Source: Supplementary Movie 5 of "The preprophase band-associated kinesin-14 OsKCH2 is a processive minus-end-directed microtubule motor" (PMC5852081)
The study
The authors purify pieces of OsKCH2, a kinesin-14 motor protein from rice (Oryza sativa), from bacteria and test in cell-free assays how they behave on microtubules and which parts of the protein matter.

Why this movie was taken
It is a comparison for the GFP-tagged motor fragment OsKCH2(289-767). Here the fragment carries an added GCN4 motif designed to join motors into tetramers (GFP-OsKCH2(289-767)T). Single-molecule TIRF assay with 1 mM ATP at room temperature. Green: GFP on individual motor complexes. Red: a HiLyte 647-labelled microtubule fixed to the coverslip, made with a brighter plus end; the white arrowhead marks the plus end (right). Layout: top panel, microtubule channel alone; lower panel, green channel alone above and the green/red merge of the same field below. Clock in min:sec, 00:00 to 10:00; 300 frames, about 2 s apart. Scale bar 5 µm.

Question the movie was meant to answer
How do individual complexes of this engineered motor behave on a single microtubule over time, including whether they change position and, if so, in which direction and how far?

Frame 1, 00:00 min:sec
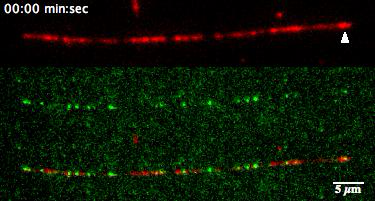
Rice OsKCH2 is a kinesin-14, a family known from other work to walk mostly toward microtubule minus ends, often as homodimers that let go after one or a few steps unless several work together. This fragment, residues 289-767, keeps the motor but lacks the N-terminal part of the protein. The added GCN4 motif should join the chains into tetramers, so each complex could carry up to four ATP-hydrolysing heads and four GFPs. With more heads, one is more likely to stay bound while another detaches and rebinds, which could lengthen runs. The comparison with the untagged-by-GCN4 fragment asks whether tetramerization changes movement, in direction or in distance.

The track is one fixed microtubule about 50 µm long, with its plus end at the arrowhead and its minus end opposite, long enough to record extended runs. At time zero, with 1 mM ATP present, roughly a dozen or more GFP complexes already sit along the lattice, from near the minus end to near the plus end, with no overwhelming build-up at either. They coincide with the microtubule in the merge, so the motors are binding it. Their unequal brightness may reflect differing GFP number or bleaching. One frame cannot show whether they are walking, diffusing or stuck.

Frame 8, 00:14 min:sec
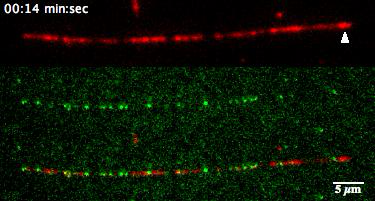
The OsKCH2 complexes are walking, and they walk toward the minus end. A clear one, just minus-ward of mid-microtubule, advances away from the plus end by about 2 µm in 14 s, roughly 0.14 µm/s, without leaving the track. Several neighbours shift the same way by only about 0.5 to 1 µm, and one of these hardly moves at first. Diffusion would scatter complexes both ways, and the microtubule itself stays fixed, so the shared direction points to ATP-driven stepping. Persistence over micrometres means these complexes stay attached through many ATPase cycles. Extra heads could help by holding on while one rebinds, but the same fragment without GCN4 also makes minus-ward runs of many micrometres in the paper's companion movie, so GCN4 need not be the cause.

A bright signal also appears toward the minus-end side, on lattice that was empty at the start, probably a complex landing from solution. It then moves minus-ward and resolves into two spots, suggesting two motors or a second landing. Unequal speeds may reflect pauses or differing oligomer number. No strong minus-end accumulation is visible yet.

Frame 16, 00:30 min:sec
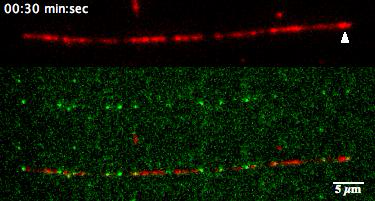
The OsKCH2 complexes keep walking toward the minus end, each on its own schedule. One just minus-ward of mid-microtubule covers about 2.1 µm in 16 s at a steady pace, near 0.13 µm/s. The recently resolved pair separates further, which supports two independent motors: the leader goes about 2.5 µm, while the trailing one almost stalls until about 00:20 and then runs at roughly 0.1 µm/s. A single motor can therefore switch pace, perhaps through a weakly stepping bound state or a lattice obstacle, so differing oligomer number alone need not explain unequal speeds. The brightest complex near mid-microtubule only creeps, at about 0.05 µm/s, much as it did before.

Fewer complexes remain on the minus-end half. Some spots fade or vanish along the lattice, including one about 2 µm from the end, so either those motors detached or their GFP bleached. One signal holds at the minus end throughout, suggesting a motor can linger there, but no crowd has built up.

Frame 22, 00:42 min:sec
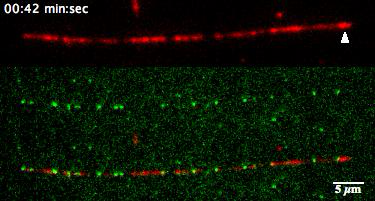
The OsKCH2 complexes keep stepping toward the minus end, and one now closes on a slower motor ahead. The walker behind covers about 2.4 µm in 12 s (roughly 0.2 µm/s), while the motor it follows advances only about 0.6 µm and nearly stops after 00:38, so their gap falls from about 2.7 to 0.9 µm. Both stay bound, but whether they can pass or block each other is not yet testable. A third motor farther ahead moves about 1.4 µm, fastest after 00:38.

The bright mid-microtubule complex that had been creeping speeds up to about 0.13 µm/s after 00:36, so its slow state was reversible, as expected for a pause rather than a damaged motor. Another complex toward the plus end hardly shifts. Off-track spots stuck on the glass stay put, arguing against drift.

A signal beside the one lingering at the minus end appears only at 00:42, probably a new landing, so this is not yet accumulation.

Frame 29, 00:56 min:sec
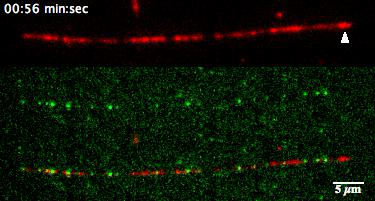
The OsKCH2 complexes keep walking minus-ward, and some now meet on the lattice. Toward the minus end, one motor closes a gap of roughly 1.4 µm to a slower motor ahead within about 4 s, and a bright signal then stays there through 00:56. Neither contact nor binding can be resolved, and a spot stuck on the glass about 0.5 µm beside the microtubule adds its light there. A faint trace continues minus-ward from the meeting place, so one motor may have walked on rather than been blocked.

At the next bright spot farther ahead, a second signal joins from the plus-end side, and smaller spots then appear on its minus-end side after about 00:50. A motor may have passed or left this cluster, but fresh landings could look the same.

The earlier closing pair does not meet: both slow to about 0.05-0.07 µm/s and stay roughly 1 µm apart, too far for direct collision.

Near the plus end, one complex covers about 2 µm at 0.14 µm/s, and another probably lands ahead of it. At the minus end, the possible newcomer is gone by 00:44 and the resident signal dims, so there is still no build-up.

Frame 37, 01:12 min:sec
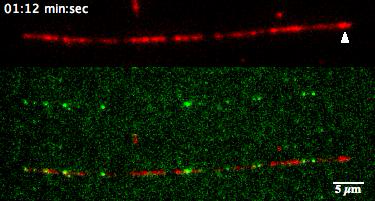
The OsKCH2 complexes keep walking minus-ward, and motors catching stalled ones recur. A complex about 1.6 µm behind the bright mid-microtubule motor, which has stopped, runs up to it at roughly 0.1 µm/s; from about 01:10 they form one brighter spot. It is not a new landing: it brightens here, but it had been walking in dimly from farther back since the start. The added brightness fits two complexes together, but not necessarily bound to each other. Near the plus end, another covers about 2 µm toward a nearly stationary motor, still roughly 1.6 µm short.

The small spots ahead of the leading cluster on the minus-end side prove to be independent walkers: two advance about 2 µm at about 0.13 µm/s while the bright cluster they were near moves only about 0.9 µm. The next bright spot behind that cluster creeps about 0.6 µm. Another motor approaching this spot at 0.17 µm/s disappears after 01:04 while still over 2 µm behind it, so it probably detached, or bleached.

The minus-end resident is gone by about 01:00, and the leading walker now nears that end. Loss there may offset arrivals, which would explain why no crowd forms.

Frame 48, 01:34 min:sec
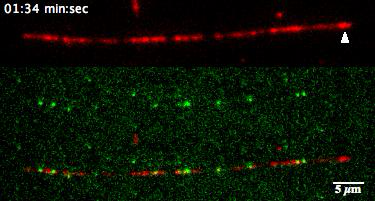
The OsKCH2 complexes still step minus-ward, and one now probably walks past a stopped motor. Near the plus end, the trailing walker reaches the nearly stationary motor by about 01:20-01:24. They form one bright spot, then resolve at 01:34 with one roughly 1 µm ahead and the other still at the original site. The moving signal keeps about the same pace, near 0.1 µm/s, before and after the meeting, which favours passing, perhaps on another protofilament. The stopped motor restarting just as the newcomer halts would look the same. Either way, contact did not lock them together.

Toward the minus end, the creeping motor runs about 1.8 µm at 0.08 µm/s. The light left behind comes from a spot stuck on the glass just beside the track, not from a companion motor.

Ahead of the stalled mid-microtubule cluster, a complex appears by 01:16, about 2 µm away and probably from solution, then runs some 3 µm at about 0.17 µm/s. The cluster's main signal hardly moves.

The bright motor on the minus-end half loses about a third of its signal between 01:26 and 01:34 but walks on, so part of its GFP bleached or a second motor left. The leading walker reaches the tip and its signal is gone after about 01:22, so this arrival was held only briefly, though bleaching could contribute.

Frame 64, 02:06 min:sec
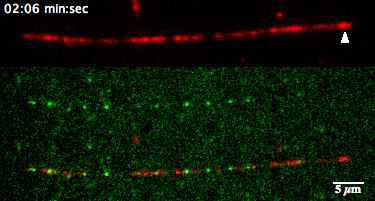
The OsKCH2 complexes keep walking minus-ward, and the stalled mid-microtubule cluster now breaks up. One motor leaves it and covers about 3.5 µm at about 0.11 µm/s. A second separates by about 01:50 but is lost after 01:56, leaving one stationary spot. This supports temporary crowding rather than stable cross-linking, although newcomers landing ahead could contribute.

Behind the cluster, one walker advances about 3 µm at 0.1 µm/s; the spot now where it began is another complex, not a stalled motor. The next motor ahead pauses until about 01:44, then moves 1.6 µm.

A bright complex appears on bare lattice by 01:46 and walks about 2.2 µm at 0.11 µm/s. It almost fades at 02:00, then reappears on course, so brief dimming need not mean detachment.

Of the pair near the plus end, the leading motor is lost by about 01:46, through detachment or bleaching. The parked one blinks off briefly at about 01:44, returns at the same place, and restarts at about 02:00 after standing for nearly a minute, moving about 1 µm by 02:06. Its stop was therefore reversible. The leading motor on the minus-end half stops about 1.5 µm short of the minus end, where there is still no build-up.

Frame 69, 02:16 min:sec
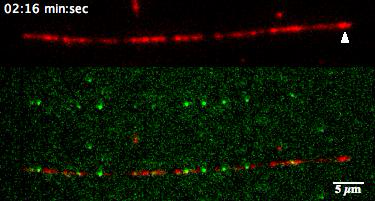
The OsKCH2 complexes keep walking minus-ward, and the fastest now closes on the stopped leader near the minus end. It covers about 1.9 µm in 10 s (0.19 µm/s) while the leader almost stays put, so their gap shrinks from about 2.8 to 1 µm. Because they have not touched, the leader's stop cannot be blamed on a collision from behind. A local lattice fault or a non-stepping bound state is possible; it also dims by the end.

Farther back, two walkers on the minus-end half advance nearly 1 µm each at about 0.08 µm/s. The one ahead approaches a fixed spot, but that spot lies about 0.5 µm to the side of the microtubule, so it is adsorbed material and not a motor in its way. In mid-microtubule, one motor is stalled while the two behind it move 0.7-1 µm. Pausing thus looks individual rather than imposed on the whole track.

On the plus-end stretch, the complex that had just restarted keeps walking, about 1 µm at 0.1 µm/s. Directed runs therefore resume far from the minus end, where there is still no crowd.

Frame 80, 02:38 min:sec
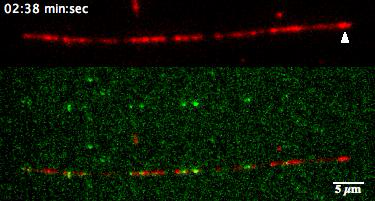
The OsKCH2 complexes keep stepping minus-ward, and at least one carries on through the place where the leader had stopped. The fast motor near the minus end reaches that position by about 02:20-02:24 and the two look like one spot, which moves on at under 0.1 µm/s. By 02:34-02:38 it has resolved into two dim signals, one at the tip and one about 1 µm short. The site is therefore passable, which weakens the idea of a permanent lattice block and favours a reversible non-stepping state.

In mid-microtubule, one complex creeps about 1.3 µm while a signal behind closes in, and by 02:38 they form one brighter spot. The closing signal appears at about 02:26 some 1.5 µm ahead of the walker that had been following, and both are visible for a moment before the older one is lost, so a fresh landing probably took its place. The motor ahead stays nearly stalled.

On the minus-end half, the bright walker covers about 2.4 µm at 0.11 µm/s but dims. Farther back, the complex that earlier left the mid-microtubule cluster gains on a near-stationary one. The plus-end-side walker pauses until about 02:34, then moves on dimly.

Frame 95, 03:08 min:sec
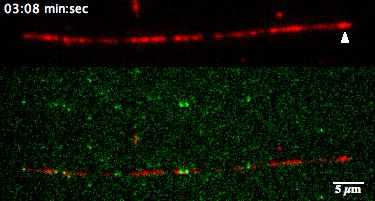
The OsKCH2 complexes still move only minus-ward, but several are now held up while others run. In mid-microtubule, the trailing motor of a bright pair advances about 1.5 µm by 02:58 and then stops roughly 0.9 µm behind a leader that creeps only about 0.4 µm. That gap is far larger than a motor, so direct collision cannot explain the stop. Both probably entered a weakly stepping bound state, though an unlabelled motor or lattice fault between them is possible.

Ahead of them, another complex walks about 4 µm at a steady 0.13 µm/s, through the place where a slower motor had been. The slower motor has restarted as well, and the two are nearly together by 03:08. Nearer the minus end, the bright walker continues about 2 µm, past the spot stuck on the glass, and a dimmer second walker follows it past the same place, so that spot does not obstruct the track.

Two faint signals merge at the minus-end tip, and one persists there to 03:08, so a motor can linger at the end for tens of seconds. No crowd forms. On the plus-end half, a second signal separates minus-ward from the parked one, which stays despite flickering, while a dim complex farther back walks about 3 µm.

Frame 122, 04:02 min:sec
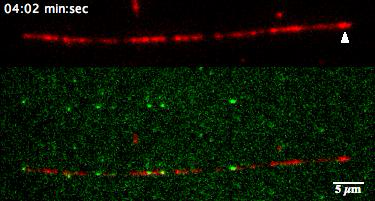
The two stalled mid-microtubule OsKCH2 complexes both resume walking toward the minus end, so their stop was a reversible pause. The leader starts first, already about 0.9 µm on by 03:16 while the trailing motor has barely moved, then the trailing motor follows. Over 54 s they cover about 5 and 4 µm (roughly 0.1 and 0.07 µm/s), and their gap widens from about 1 to 2 µm. Separate restarts argue against the motors being physically coupled.

The motor parked toward the plus end also restarts after 03:26, advances about 2 µm by 03:44, then slows. There it closes on the signal that had moved off ahead of it, while a dim walker approaches from about 3 µm behind, so the brighter spot at 04:02 probably holds two or three complexes. These restarts support a weakly stepping bound state, although a temporary obstacle remains possible.

Nearer the minus end, a walker covers nearly 3 µm by 03:26 and brightens. It then resolves: one signal stays and is lost by about 03:40, while the other goes on toward the tip. The tip resident disappears at about 03:36, and a signal that appears just short of the end, followed by this walker, merges there. By 04:02 one tip signal remains: retention without a crowd.

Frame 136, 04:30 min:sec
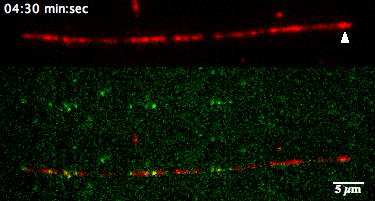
The bright spot toward the plus end proves to hold several OsKCH2 complexes, and two of them now walk minus-ward. From about 04:12 the spot stretches, and by 04:26 it has clearly resolved. The leader covers about 3.3 µm at 0.12 µm/s and the follower about 2.2 µm, leaving them roughly 1.1 µm apart. A third, dimmer signal stays near the original site and hardly moves. Once again, sharing a site does not couple motors.

In mid-microtubule, the leader keeps about 0.1 µm/s while the trailing motor drops to about 0.05, so their gap grows from roughly 2 to 4 µm. A complex appears between them at 04:06, probably a landing, and advances about 1 µm. It then becomes hard to see; the signal at 04:26 may be the same motor paused or another.

On the minus-end half, a complex that becomes clear at about 04:04 walks roughly 1.4 µm and then pauses beside the spot stuck on the glass. A faint walker behind it covers about 3.5 µm and is about 1.5 µm short of it by 04:30. The tip signal flickers and is dim by 04:30, so no crowd has formed.

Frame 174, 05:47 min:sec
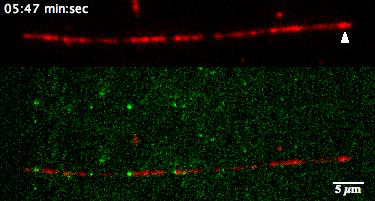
The OsKCH2 complexes keep walking minus-ward, and each alternates between running and pausing. The motor ahead in mid-microtubule covers about 6.4 µm in 77 s. From 04:42 to about 05:07 it advances less than 1 µm, then runs at about 0.12 µm/s. The one behind merges with a fainter signal at 04:42, separates into two by 05:09, and continues as a single spot at about 0.05 µm/s before stalling near 05:30. The other motor's fate is unclear.

The pair toward the plus end walks on in tandem at about 0.12 µm/s, the front one dimmer, until they merge at about 05:03. A single bright signal continues, slows at about 05:19 roughly 1.3 µm short of a faint new signal, too far for contact, then covers that distance and parks there from about 05:35. The third complex left behind creeps about 1 µm.

On the minus-end half, the faint walker reaches the paused motor at about 04:42 and one signal runs straight on; the other leaves about 12 s later. They walk about 1 µm apart, rejoin by 05:25, and advance at about 0.08 µm/s to within about 2 µm of the end. Meeting thus neither stopped the walker nor bound the two permanently. The tip signal is gone by about 04:44, so retention there was temporary.

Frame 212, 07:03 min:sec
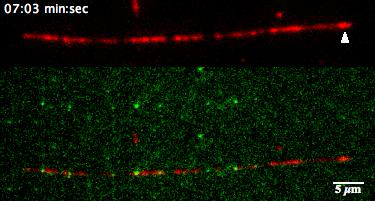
The OsKCH2 complexes still walk only minus-ward, and a motor stalled in mid-microtubule restarts without being touched. It stays put until about 06:25, then covers roughly 2.7 µm at 0.07 µm/s. The motor behind it, after about 6 µm at a nearly steady 0.1 µm/s, was still over 3 µm away at the restart, so neither collision nor pushing explains it. That follower then almost stops around 06:51, about 1.3 µm before the place where the first had stalled. The two stops do not coincide, which favours a weak stepping state over one shared lattice fault.

Another complex, clear by about 06:00, follows with about 7.5 µm at 0.12 µm/s, while the one behind it creeps and dims.

On the minus-end half, the long-distance walker goes nearly 8 µm at 0.11 µm/s, passing beside the spot stuck on the glass at about 06:27 without a stop, and parks at about 06:59 some 3 µm from the end. A motor can therefore run this far before pausing.

A tip signal at 06:15-06:45, probably the earlier walker arriving, is gone by 06:51. On the plus-end stretch, new complexes, one bright by 06:51, also move minus-ward.

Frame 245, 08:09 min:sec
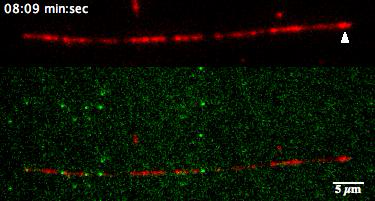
The OsKCH2 complexes still walk only minus-ward, and one may get past a stalled motor. Just plus-ward of mid-microtubule, a complex stays nearly still from about 07:13 to 07:47. A walker behind it speeds up to roughly 0.2 µm/s and the two form one brighter spot at 07:47. Ten seconds later one motor is about 1.8 µm ahead while the other sits at the original site. The unbroken pace suggests passing, perhaps on another protofilament, but the stalled motor could instead have restarted as the newcomer stopped. By 08:09 the leading signal is lost, through detachment or bleaching.

On the minus-end half, two complexes walk in tandem at about 0.1 µm/s, roughly 2.6 µm apart from 07:25 to 07:57. Their identities are then uncertain, because one of the two signals may have disappeared.

Near the minus end, a paused motor is joined from behind by 07:37. The spot resolves by 07:47 and both signals shift minus-ward. One signal lies almost at the tip by 08:09, still without a crowd.

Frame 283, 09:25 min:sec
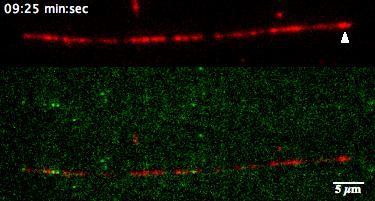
The OsKCH2 complexes still walk only minus-ward, and one faster motor now keeps pace with a slower one after catching it. On the minus-end half, the trailing complex runs at 0.12-0.16 µm/s, while the one ahead does only about 0.07. They meet by about 08:35-08:47, then cover nearly 3 µm together at about 0.08 µm/s, appearing as one or two spots and lying about 0.8 µm apart by 09:25. The shared pace suggests the slow leader holds up the follower on the same lattice path, although a coincidental slowdown or an exchange of places remains possible. The final separation again argues against stable coupling.

Ahead of them, another walker covers about 4.7 µm by 08:47 and apparently joins the motor at the minus-end tip by 08:59. The signal there is faint by 09:13, so loss or bleaching still prevents a crowd.

The motor stalled just plus-ward of mid-microtubule stays put until about 08:35, then creeps about 1.5 µm and dims, showing that this stop was also reversible.

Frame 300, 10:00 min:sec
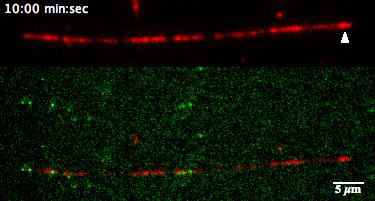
The OsKCH2 complexes are still walking only minus-ward as the recording ends, and the recent tandem comes apart. Its front motor covers about 3.5 µm at 0.11 µm/s. The rear signal fades by about 09:31; from 09:38 a bright one is parked less than 1 µm ahead of where it was, either the same motor or a fresh landing. The front motor was therefore not the inherently slow one, which weakens my idea that a slow leader held up its follower. It is as bright as the faster motor was before they met, and brighter than the slow one, so they probably exchanged places. Ahead of them, a complex becomes clear by about 09:29, probably a landing, and walks about 2.5 µm, slowing as it reaches the minus-end tip by 09:54-10:00. The former tandem motor is then about 1 µm behind it, still with no crowd.

The complex near mid-microtubule barely creeps, and the plus-end half has no clear walker, through loss or bleaching.

Over ten minutes, individual complexes have made minus-ward runs of several micrometres or more, mostly near 0.1 µm/s, interrupted by pauses. Since the fragment without GCN4 also makes such runs in the paper's companion movies, tetramerization is not needed for movement or its direction.

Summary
OsKCH2(289-767)T complexes behave as ATP-fuelled walkers that bind the fixed microtubule, step toward its minus end and alternate between running and pausing. At 00:00 a dozen or more sat along the lattice. By 00:14 several had shifted minus-ward, a clear one at 0.14 µm/s, and every clearly directed run through 10:00 went that way, mostly near 0.1 µm/s and up to about 0.2. Presumably at least one head stays bound while another steps, though heads cannot be counted here.

Pauses were often reversible: a plus-end-side motor stopped at about 01:00 restarted at 02:00, and two mid-microtubule complexes stalled by about 02:58-03:08 had both resumed by 04:02. Complexes met and later separated (01:34, 04:30, 07:57). New signals, probably landings, kept starting runs. Signals reached the minus-end tip and lingered for up to about a minute, but no crowd formed. Fewer complexes remained visible at 10:00, chiefly on the minus-end half, consistent with minus-ward departure, detachment and GFP bleaching. One persistent bright spot on the minus-end half lies about 0.5 µm beside the microtubule and never moves; it is adsorbed material, and walkers go past it.

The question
The movie answers clearly on movement and direction, and partly on distance. Individual complexes change position and walk toward the minus end, away from the arrowhead (00:00-00:14 and throughout), while the microtubule stays fixed. Runs of several micrometres are common: about 4 µm (02:38-03:08), 6.4 µm with a pause (04:30-05:47) and nearly 8 µm (05:47-06:59). One mid-microtubule complex can be followed for about 23 µm between 02:38 and 06:59, with pauses. True run lengths remain uncertain because signals merge, bleach and reach the end. The movie cannot show that complexes are tetramers. In the paper's companion movies (Supplementary Movies 3 and 4), the fragment without GCN4 also walks minus-ward on single microtubules, in one case for about 22 µm at 0.11 µm/s, so GCN4 is not needed for direction or for long runs. Whether it changes run length, pausing or attachment needs many motors measured side by side.

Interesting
First, motors pause and restart independently, sometimes micrometres from any visible neighbour. This suggests a weakly stepping bound state, although lattice faults or unlabelled motors remain possible. I am confident of the pauses, not their cause. Mapping stops across many motors per microtubule and varying ATP would test it.

Second, meeting motors rarely stay together, and a walker seems able to pass a stopped one. At 01:20-01:34 and 07:47-07:57 a moving signal kept much the same pace through the site of a stationary one, which stayed in place. This could mean protofilament switching or parallel tracks. I am sure they separate and fairly confident they pass, though an exchange of roles at contact cannot be excluded. Two-colour mixtures of motors, with tubulin roadblocks, would reveal exchanges.

Third, the minus-end tip holds motors only temporarily despite repeated arrivals. End release may balance arrival, which would matter if the motor had to gather at minus ends in cells, but bleaching could hide retained motors. My confidence in release is moderate to low. Dwell times measured at several laser powers, with higher motor concentrations, would separate release from bleaching.

